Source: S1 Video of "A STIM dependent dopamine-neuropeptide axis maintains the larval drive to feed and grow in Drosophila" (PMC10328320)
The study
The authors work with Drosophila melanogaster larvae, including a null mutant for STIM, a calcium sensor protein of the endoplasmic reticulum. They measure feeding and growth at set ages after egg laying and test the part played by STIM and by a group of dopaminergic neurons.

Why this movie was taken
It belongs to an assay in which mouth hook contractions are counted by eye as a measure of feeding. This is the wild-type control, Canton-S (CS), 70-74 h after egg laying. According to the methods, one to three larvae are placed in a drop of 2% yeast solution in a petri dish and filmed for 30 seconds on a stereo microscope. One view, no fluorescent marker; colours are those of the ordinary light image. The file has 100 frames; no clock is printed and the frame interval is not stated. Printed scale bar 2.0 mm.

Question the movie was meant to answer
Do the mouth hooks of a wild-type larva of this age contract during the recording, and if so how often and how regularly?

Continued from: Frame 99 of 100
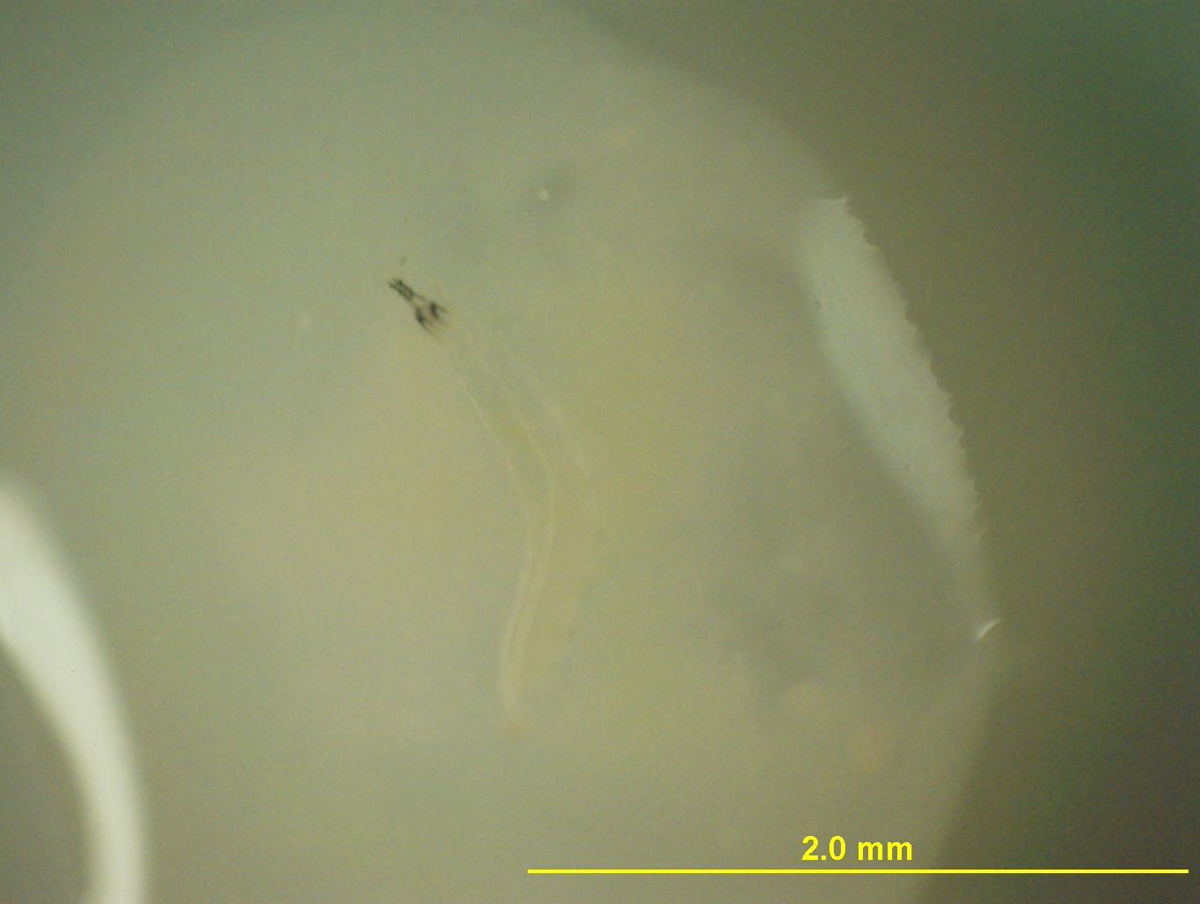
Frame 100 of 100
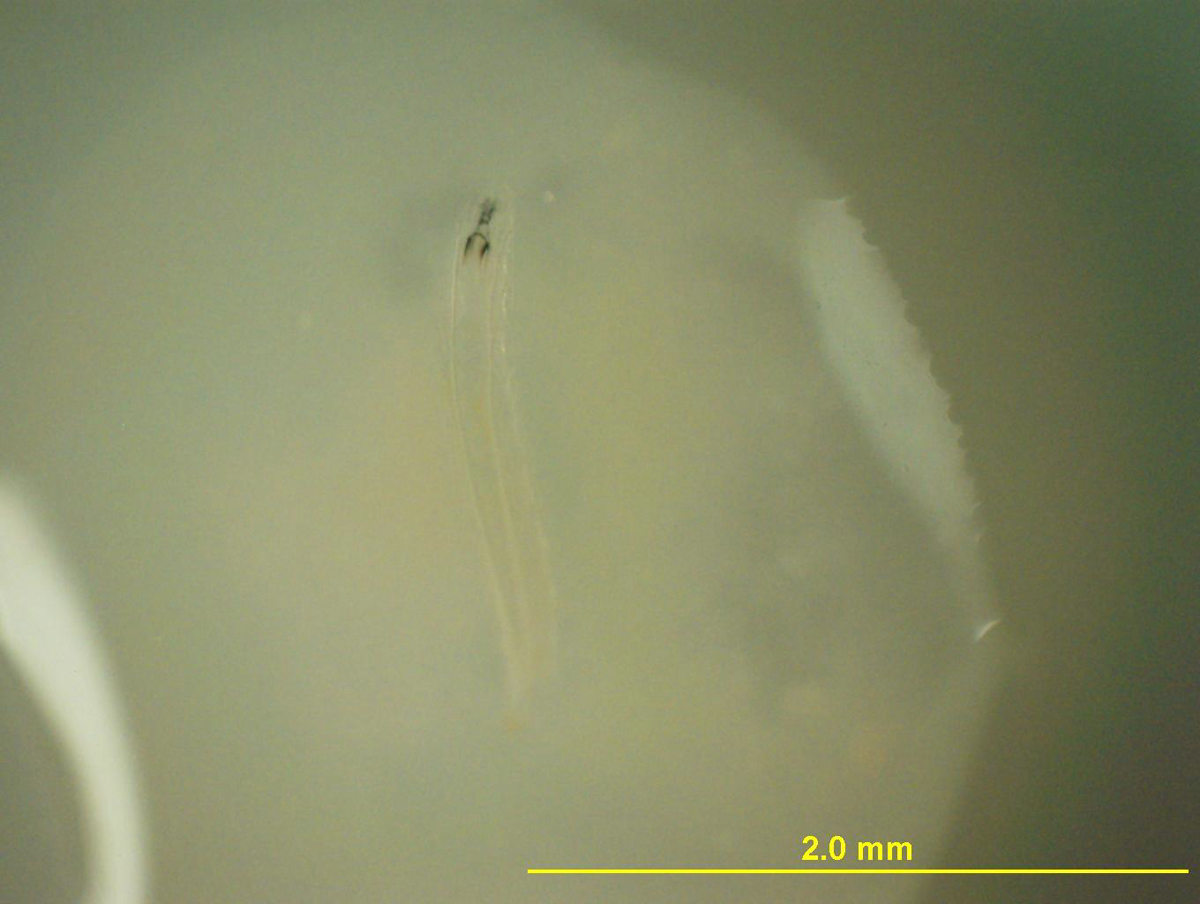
The larva throws its front body out of the inward bend, the largest swing so far. The feeding skeleton's axis turns about 60° in one frame step and the hook tips move roughly 0.38 mm, while the tail stays in place. The tracheal trunks run almost straight along the front body, so the inner longitudinal muscles probably relax as the outer ones shorten, with internal pressure helping.

The hooks are angled slightly off the body axis at 100, but the skeleton's visible length barely changes, so I do not count a closure.

Overall, this wild-type larva's hooks close about 18 times in 100 frames, even during steering, most often five to six frames apart, with gaps from three to ten. If these frames evenly span the stated 30 seconds, that would be about 36 closures per minute, or one every 1.5-1.8 seconds in the regular stretches. Some closures appear in a single frame and may have been missed between frames, so under that assumption this is probably a minimum rate; if the file covers a shorter time, the rate is higher.

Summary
The wild-type larva feeds with a hardened skeleton worked by muscles. From other work, subesophageal motor circuits drive elevators and depressors that swing the hooks, dorsal protractors that tilt the head, and cibarial dilators that draw food in (PMC4529123). STIM supports calcium entry when endoplasmic reticulum stores fall, but neither STIM activity nor swallowing is visible here.

No clock is printed, so times are frame numbers. The larva makes reach-and-return strokes of about 0.1 mm, and in nearly all of them the hooks close. Closures fall at 1, 6, 11, 15-16, 21, 24-26, 30-31, 36, 42-43, 48-51, 56-57, 61-62, 66, 71-76, 81, 84, 91-94 and 96. The stroke has a consistent order: the head reaches with open hooks, the hooks fold at or just after full reach, stay folded as the head retreats, and reopen near the rear. Exceptions are the rapid reaches at 86-90, which show no clear folding, and the open-hooked withdrawal at 97-99.

Head sweeps overlap with the strokes, notably at 21-25, 41-50, 71-81 and 91-100, ending with a swing of about 60°. The tail stays nearly in place, so the larva probably bends and stretches by unequal contraction of anterior body-wall muscles, without crawling.

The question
Yes, the hooks contract repeatedly: about 18 closures in 100 frames, nearly all bracketed by visible reopening. They are regular in stretches. Closures begin about five frames apart at 1-21 and exactly five apart at 56-71. The intervals range from three to ten frames once head sweeps intervene, the longest following the closure held through 71-76.

Frequency in seconds is not settled. If the frames evenly span 30 seconds, the count gives about 36 closures per minute, but the file may cover less time. At roughly 0.3 seconds per frame, brief closures could be missed, especially at 86-90. Five-frame strokes in which the hooks fold before the head retreats look like a real scooping cycle rather than a sampling artefact. One larva gives no population value. In the companion movie of one STIM-null larva of the same age, the hooks also move but stay folded for long stretches and close fewer times; that is one animal, also without a clock.

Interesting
First, feeding continues during steering, and the largest head retractions come with the longest closures: six frames at 71-76 and four at 91-94, against one or two in most ordinary strokes. Feeding and body-wall circuits may be coupled. The overlap is clear; coupling is a guess, and the large retraction at 41-45, with only a brief closure, argues against a strict link. High-speed tracking of hook phase against bend angle, with thoracic motor neurons silenced, would test it.

Second, the closed hooks usually look short and splayed, as expected for dorsoventral flexion seen from above, but they point toward the inner side of the body curve at frame 1 and away from it at 92. The head probably rolls while the hooks flex, although the fairly symmetrical skeleton at 96 weakens this, and uneven muscle pull is possible. Simultaneous top and side filming would decide.

Third, the tail holds almost still while the hooks move up to 0.38 mm. The larva may anchor its rear and search locally, perhaps keeping its spiracles near air; a similar 2% yeast assay leaves room for the spiracles to reach out of the liquid (PMC12386602). The stillness is clear, the purpose a guess. Varying drop depth, yeast distribution and oxygen would test it.

